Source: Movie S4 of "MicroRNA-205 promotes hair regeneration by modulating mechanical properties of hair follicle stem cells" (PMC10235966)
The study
The authors image hair follicles in the skin of living, anaesthetised mice by two-photon microscopy. They compare two neighbouring parts of the stem cell niche, the bulge, which holds the hair follicle stem cells (HF-SCs), and the hair germ (HG), a group of progenitors below it, at rest (telogen) and at the start of hair growth (anagen).

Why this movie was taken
It is the early anagen example, for comparison with telogen movies. No microRNA induction is mentioned for it. Epithelial cells carry Krt14-H2b-GFP, which labels nuclei (shown in white/grey). Single 3D view of one follicle. The red dotted line is fixed and outlines the HF-SC and HG compartments; the yellow dotted line and green arrowhead follow the bottom of the HG. Printed clock runs from 0 to 4 h; the frame interval is not stated for this movie. Scale bar 20 µm. Exact mouse age is not given.

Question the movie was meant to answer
Over a few hours in early anagen, do the size, shape and cell number of the HG and the bulge change or stay the same?

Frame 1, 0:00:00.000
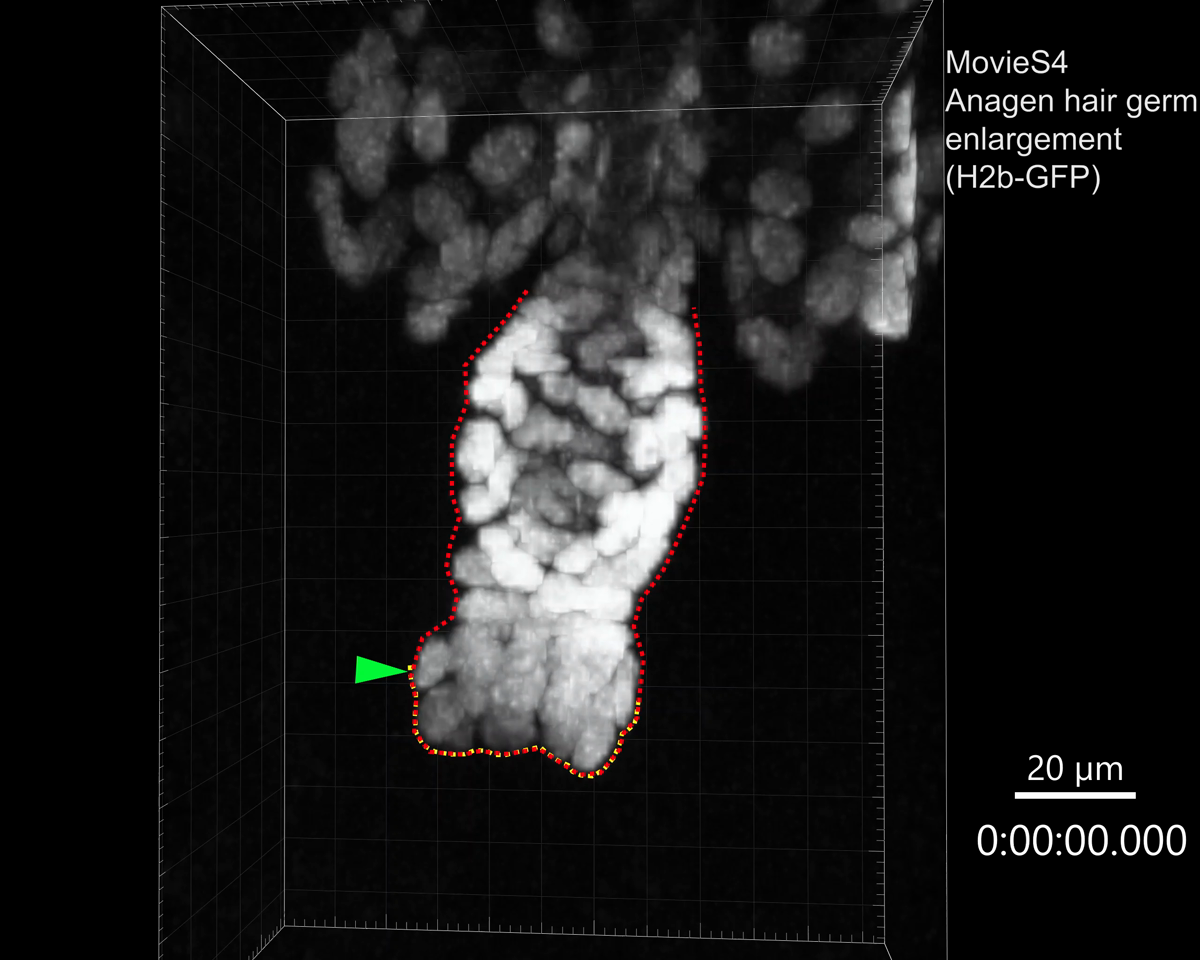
The hair germ at the base of this follicle is entering a new growth cycle, while the bulge above it holds the longer-lived stem cell reserve. From other work, signals from the dermal papilla, a mesenchymal cluster under the germ, activate germ progenitors before bulge stem cells [PMC7027765]; germ cells are the first to proliferate strongly at anagen onset and later build the new hair bulb [PMC2705795]. The papilla does not express Krt14, so it is unseen here, but it probably sits against the slightly indented germ base.

Krt14-H2b-GFP marks epithelial chromatin. Bulge nuclei form a bright, closely packed outer layer around dimmer inner nuclei, probably the inner bulge cells next to the old hair. Germ nuclei are dimmer and crowded into a broad base that flares below a narrower junction with the bulge. Their weaker signal could reflect lower Krt14 promoter activity or a deeper position; dilution by division is less likely to show, because the Krt14 promoter should keep supplying labelled histone. One frame cannot separate these. Dimmer nuclei above belong to the upper follicle and neighbouring epithelium.

The germ is already a sizeable cluster, about 35–40 µm wide, consistent with early anagen, though I see no clear mitotic figure. The moving germ boundary still coincides with the fixed outline, giving the baseline for asking whether germ and bulge grow, reshape or gain cells over four hours.

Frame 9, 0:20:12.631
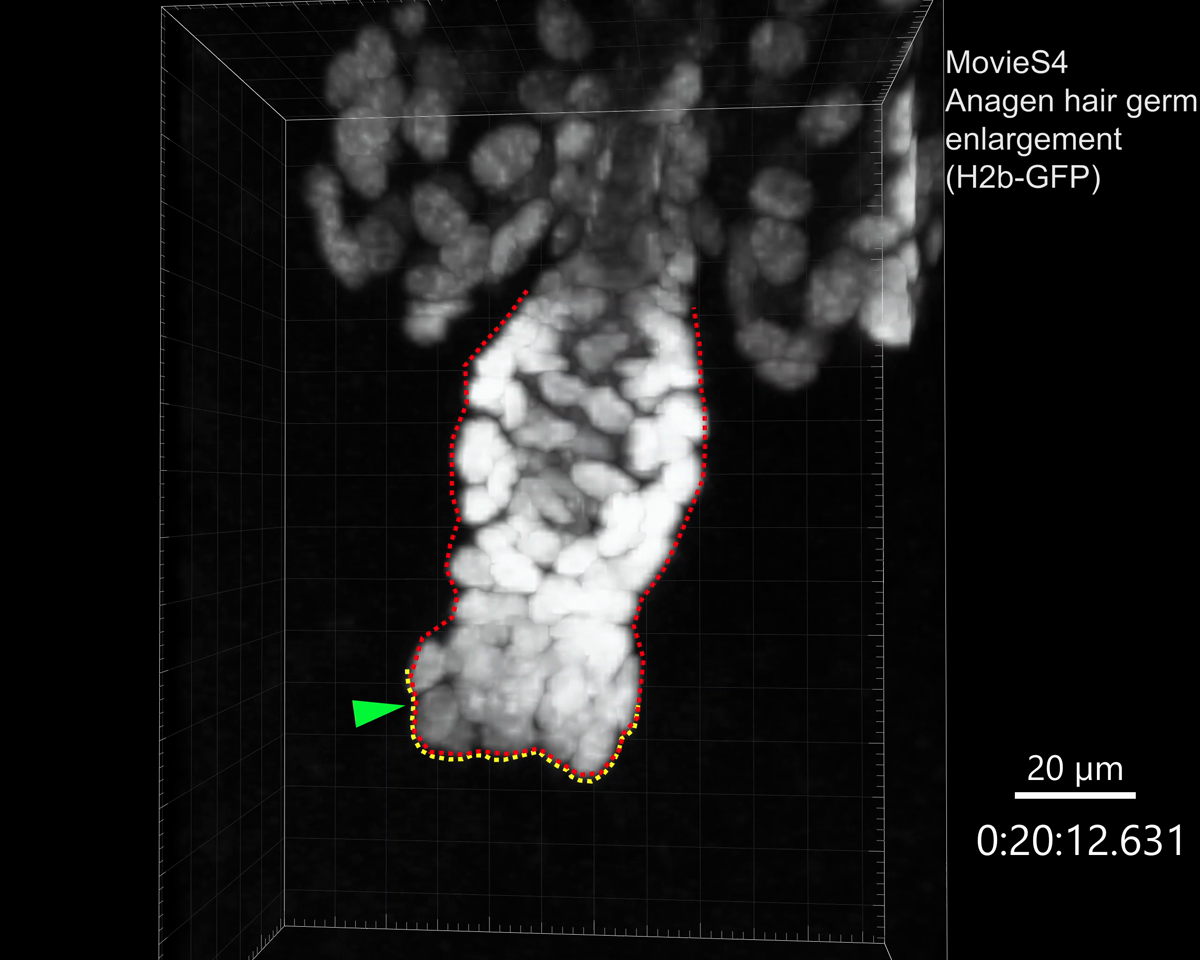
The germ may already be inching downward, but after 20 minutes the change is at the limit of detection. The traced germ base sits just under 1 µm below the fixed outline, and germ nuclei have moved about 0.5 µm the same way. Bulge nuclei and the epithelium above have moved 0.3 µm or less, so shared drift of the skin explains little of it. The arrowhead's larger slide along the flank is not matched by nuclear displacement.

Bulge nuclei keep their neighbours and positions, so the stem cell compartment is not visibly rearranging. Dark gaps between germ nuclei on one flank fill in a little, mainly because the dim basal nuclei there become much brighter. I see no clear mitotic figure or added nucleus, which fits a cell cycle lasting many hours. H2b-GFP brightens in both compartments and in the epithelium above, more likely from changed imaging conditions than from new histone synthesis in so short a time. This brightening can by itself make the germ's dim base seem to reach further.

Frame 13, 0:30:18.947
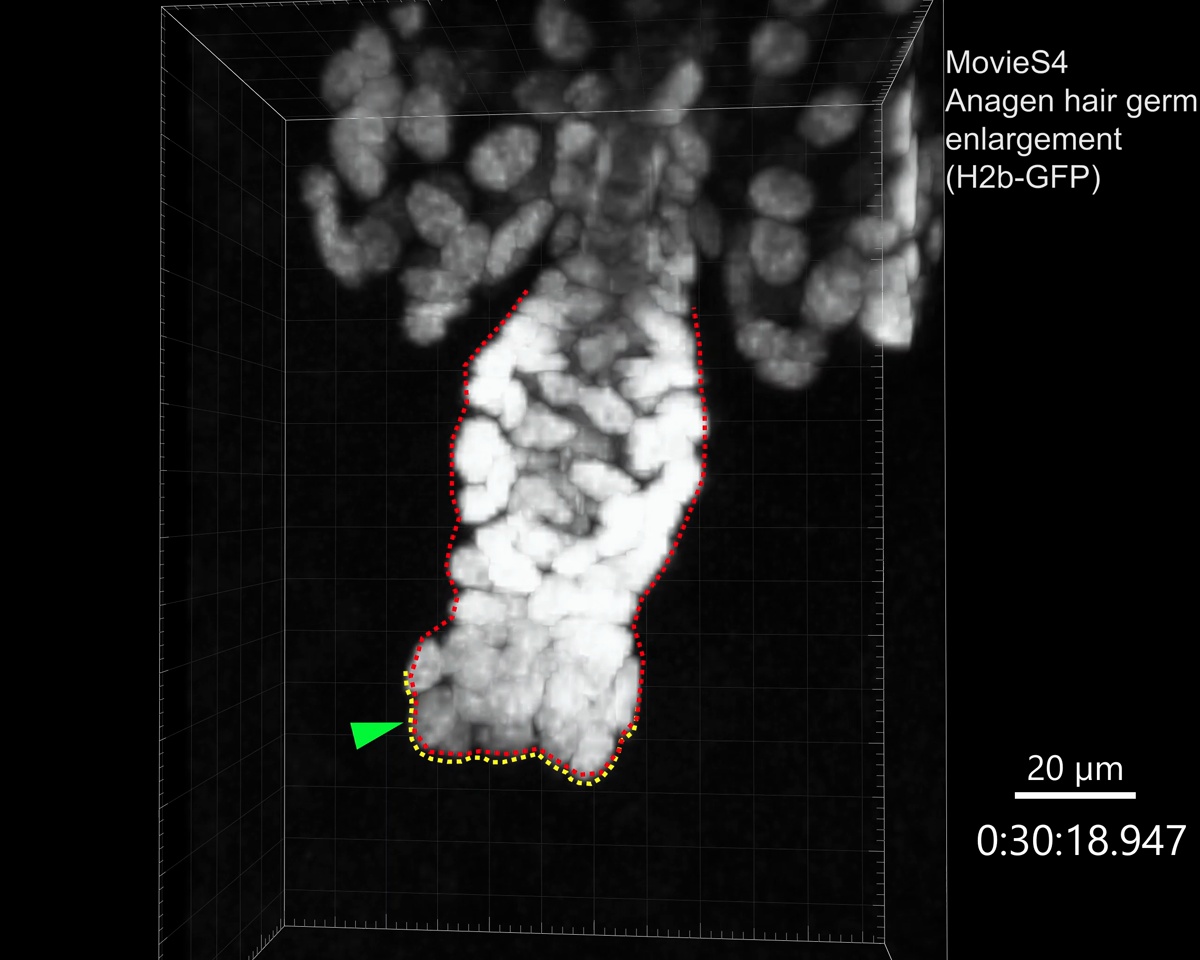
The germ and bulge remain almost unchanged over these ten minutes. The traced germ base moves outward by about 0.5 µm and germ nuclei follow by only 0.1–0.5 µm, while bulge nuclei stay where they were, so any growth is still at the edge of what can be resolved. If the germ is enlarging, it is doing so too slowly to see over ten minutes, as expected if growth depends on many cells gaining volume and dividing over hours.

Outer bulge nuclei keep their order along the follicle wall, so stem cells are neither exchanging places nor visibly moving into the germ. The germ's dim flank nucleus also stays in place, and the dark gaps near it and along the base are distinct again, so there is no lasting change in packing there. Chromatin looks grainier throughout the follicle and surrounding epithelium, which points to sharper imaging rather than chromosome condensation. I see no convincing mitotic figure or new nucleus.

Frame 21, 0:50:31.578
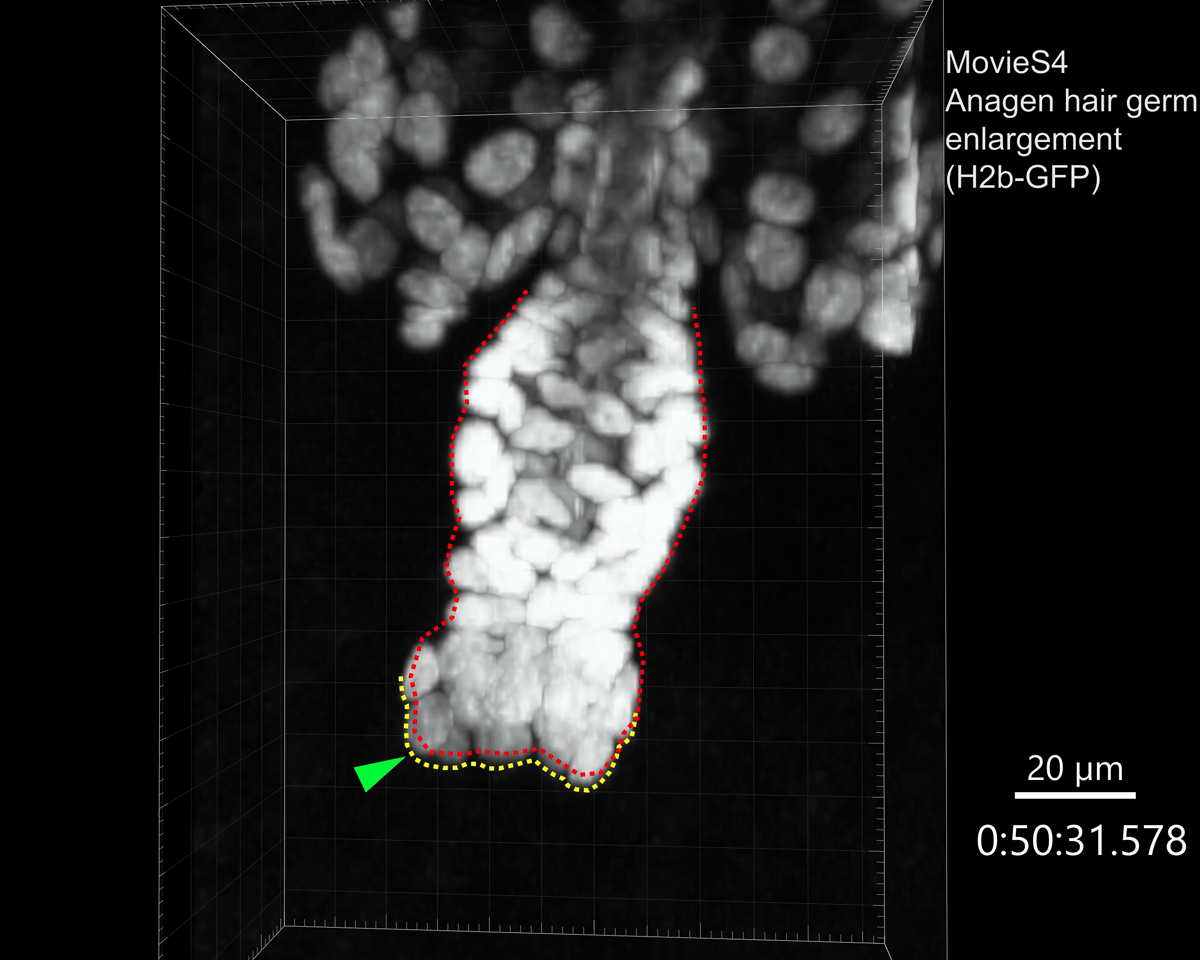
The germ is now probably beginning to extend downward, although a passing movement of the whole follicle exaggerates it. Its traced boundary advances by about 1 µm over these 20 minutes, to roughly 2 µm beyond the fixed outline, and basal germ nuclei advance by a similar amount. Much of the nuclear advance comes in one step near the end of the interval, when bulge nuclei and the epithelium above also sink by 0.5–0.7 µm. Measured against the bulge, germ nuclei have gained only about 0.5 µm, for a total near 1 µm. The drawn boundary glides smoothly between image volumes, so its steadiness is not evidence of steady growth.

Outer germ nuclei on one flank move outward by about 1 µm and now reach or slightly cross the outline, but bulge and epithelial nuclei on the same side move outward too, by about 0.5–0.7 µm. Bulge stem cells keep their neighbours and their place along the wall, so none is visibly feeding the germ. I see no clear mitotic figure or extra germ nucleus. If the extension is real, cell growth or looser packing could produce it before any division; H2b-GFP, which shows only chromatin, cannot tell these apart. Changes in chromatin graininess come and go, so I do not read them as condensation.

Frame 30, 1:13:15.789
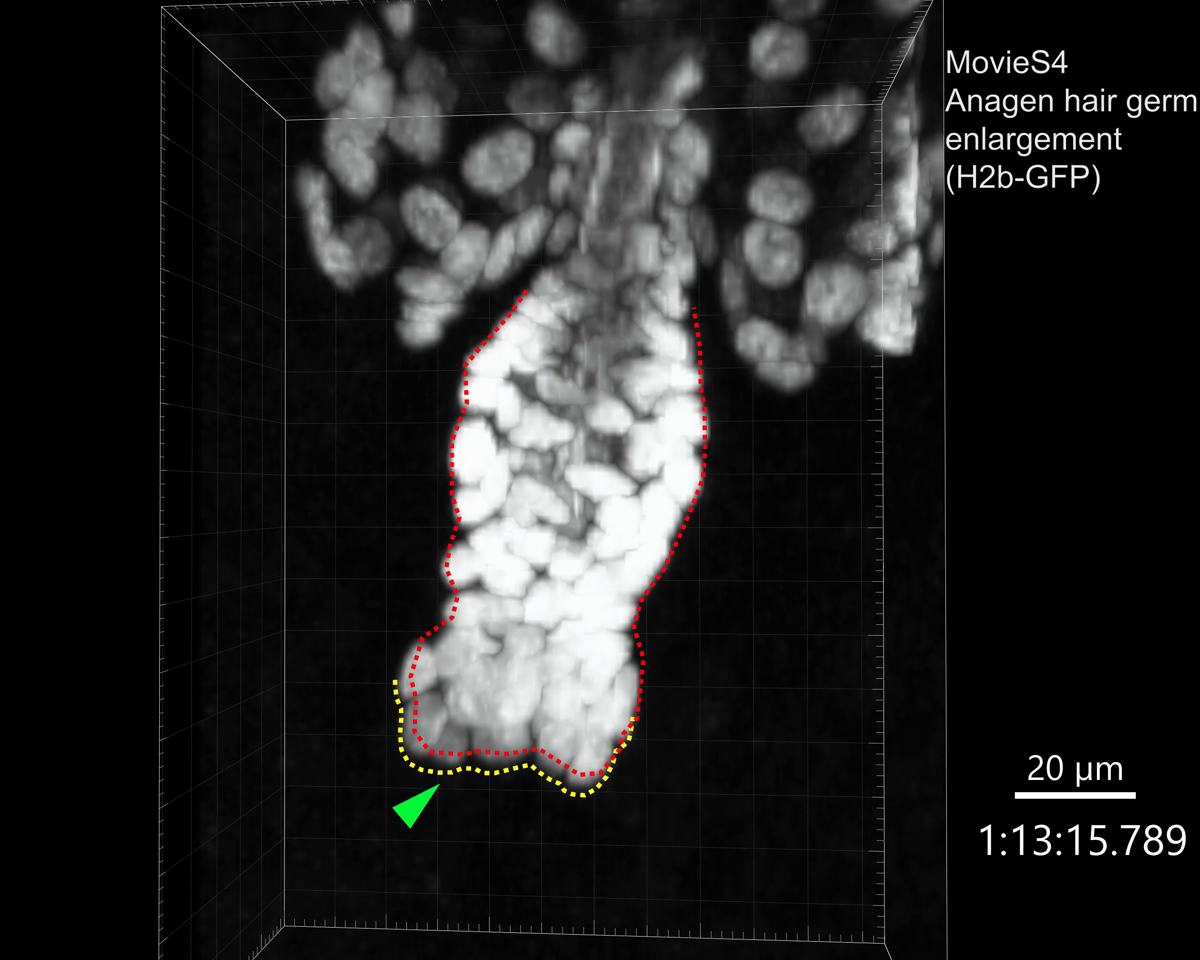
The germ is now more convincingly extending downward. The sinking of bulge and epithelium seen around 50 minutes has largely reversed, as a passing tissue movement would, whereas basal germ nuclei have stayed down. Measured against the bulge they have now moved about 1.5 µm, 0.4 µm of it in these 23 minutes. The traced base advances by almost 1 µm to about 3 µm beyond the fixed outline, and dim nuclear signal spills slightly past that outline; the trace therefore runs ahead of the nuclei, perhaps partly because dim basal signal has brightened.

The flank's sideways advance is less specific to the germ. Its nuclei move outward by about 0.5 µm, and bulge and epithelial nuclei on that side by almost as much, while the opposite bulge wall and germ flank hardly move. The follicle is thus widening or tilting toward one side along its whole lower length.

Bulge stem cells keep their order, so the downward movement is confined to the germ. Dark spaces around the dim basal nuclei vary without a steady trend, and I see no clear mitotic figure or added nucleus. Cell enlargement or small rearrangements could be extending the germ; division remains possible but unseen in this dense cluster.

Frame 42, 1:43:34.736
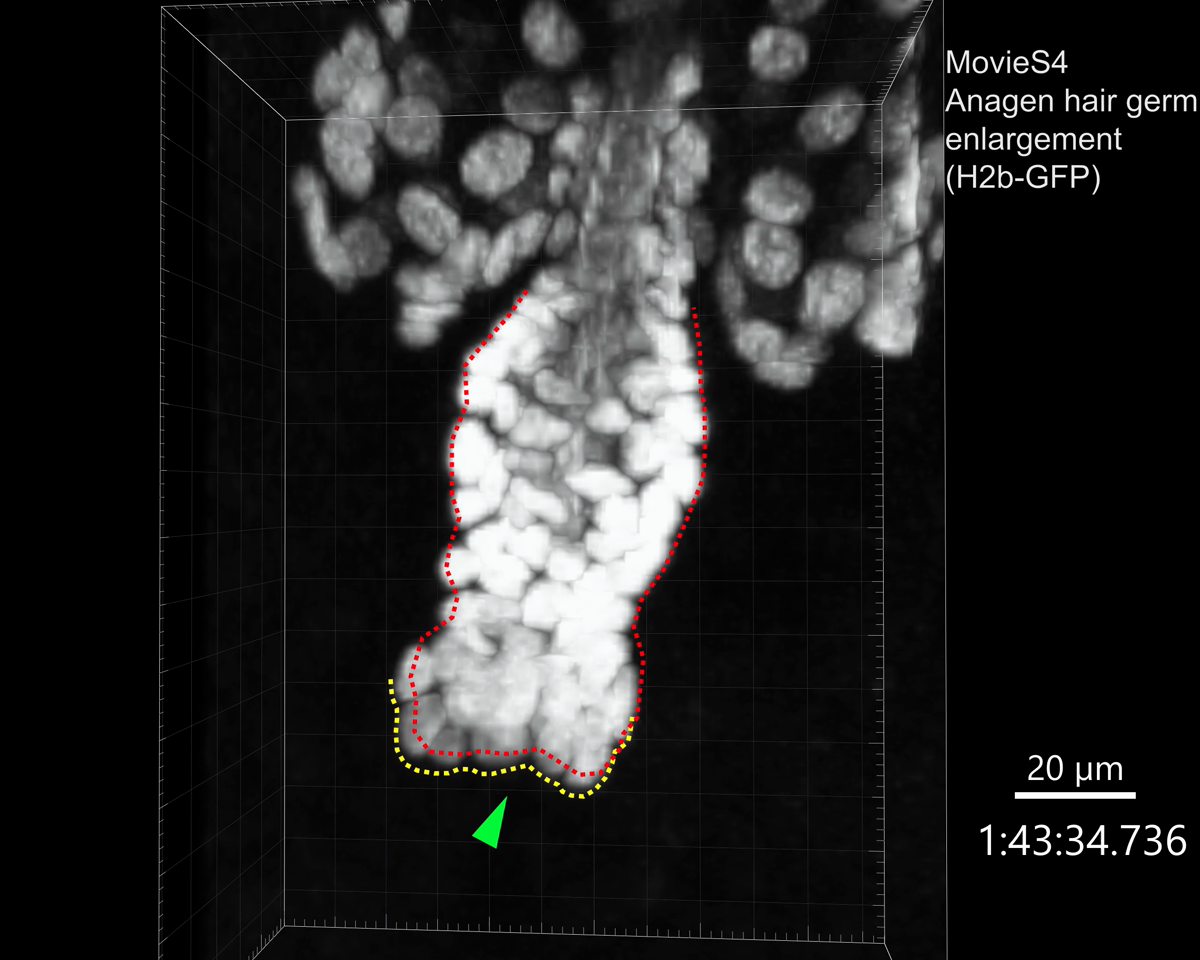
The germ's downward extension has slowed. The traced base moves less than 0.5 µm in 30 minutes, compared with about 3 µm in the preceding 73, and germ nuclei gain about 0.3 µm on the bulge, roughly half their earlier rate. Dim nuclear signal still lies beyond the original outline, so the earlier extension has not reversed. Growth this slow may be uneven, but steps this small also fall close to tissue movement and tracing error.

One flank creeps outward by a little under 1 µm in the trace and by 0.2–0.5 µm in its nuclei. The opposite germ flank and bulge wall hardly move, whereas bulge and epithelial nuclei on the advancing side shift outward by 0.4–0.7 µm. The slight widening is therefore shared by germ and bulge rather than produced by the germ alone.

Bulge stem cells keep their neighbours, again with no visible movement into the germ. Within the germ, the central nuclei look more merged above the dim basal ones. This could reflect slight repacking, but overlap in depth hides individual nuclei, and I see no clear mitosis or added cell.

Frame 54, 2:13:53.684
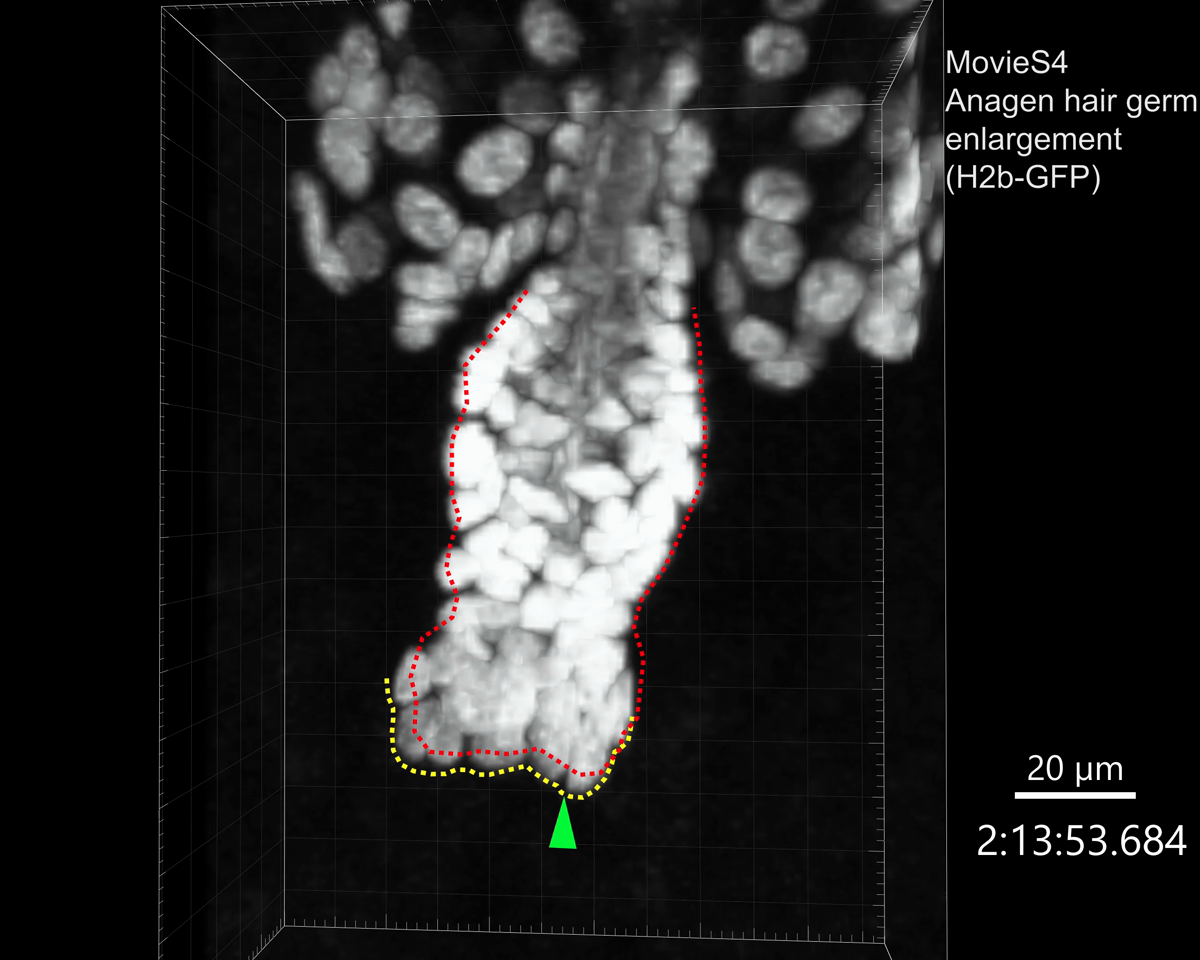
The germ's outer limit has nearly stopped advancing: its traced base stays within about 0.5 µm over these 30 minutes, a little more than 3 µm beyond the original outline. Germ nuclei look about 0.7 µm lower, but most of that is a last-minute sinking that bulge nuclei share; against the bulge they gain only about 0.2 µm. The earlier gain persists, so the germ has not recoiled, as a brief tissue wobble would probably have allowed. The flank creeps out by another 0.4–0.7 µm, and bulge nuclei on that side shift by about 0.5 µm, so again little of this is widening of the germ alone.

On the opposite flank a dark notch deepens just below the bulge junction, as an elongated germ nucleus at the surface slips toward the base and its neighbours draw slightly inward. This suggests that germ cells are shifting within the cluster, pulling away from the bulge on that side, though a slight tilt in depth could contribute.

The dim nuclei at the germ's basal flank corner show more clearly, filling much of the space between the fixed and traced outlines. This strengthens the case that germ cells really occupy the extended region, although changed focus could also reveal them; it need not mean new cells. I see no mitotic figure or separating daughter nuclei, and bulge stem cells keep their order.

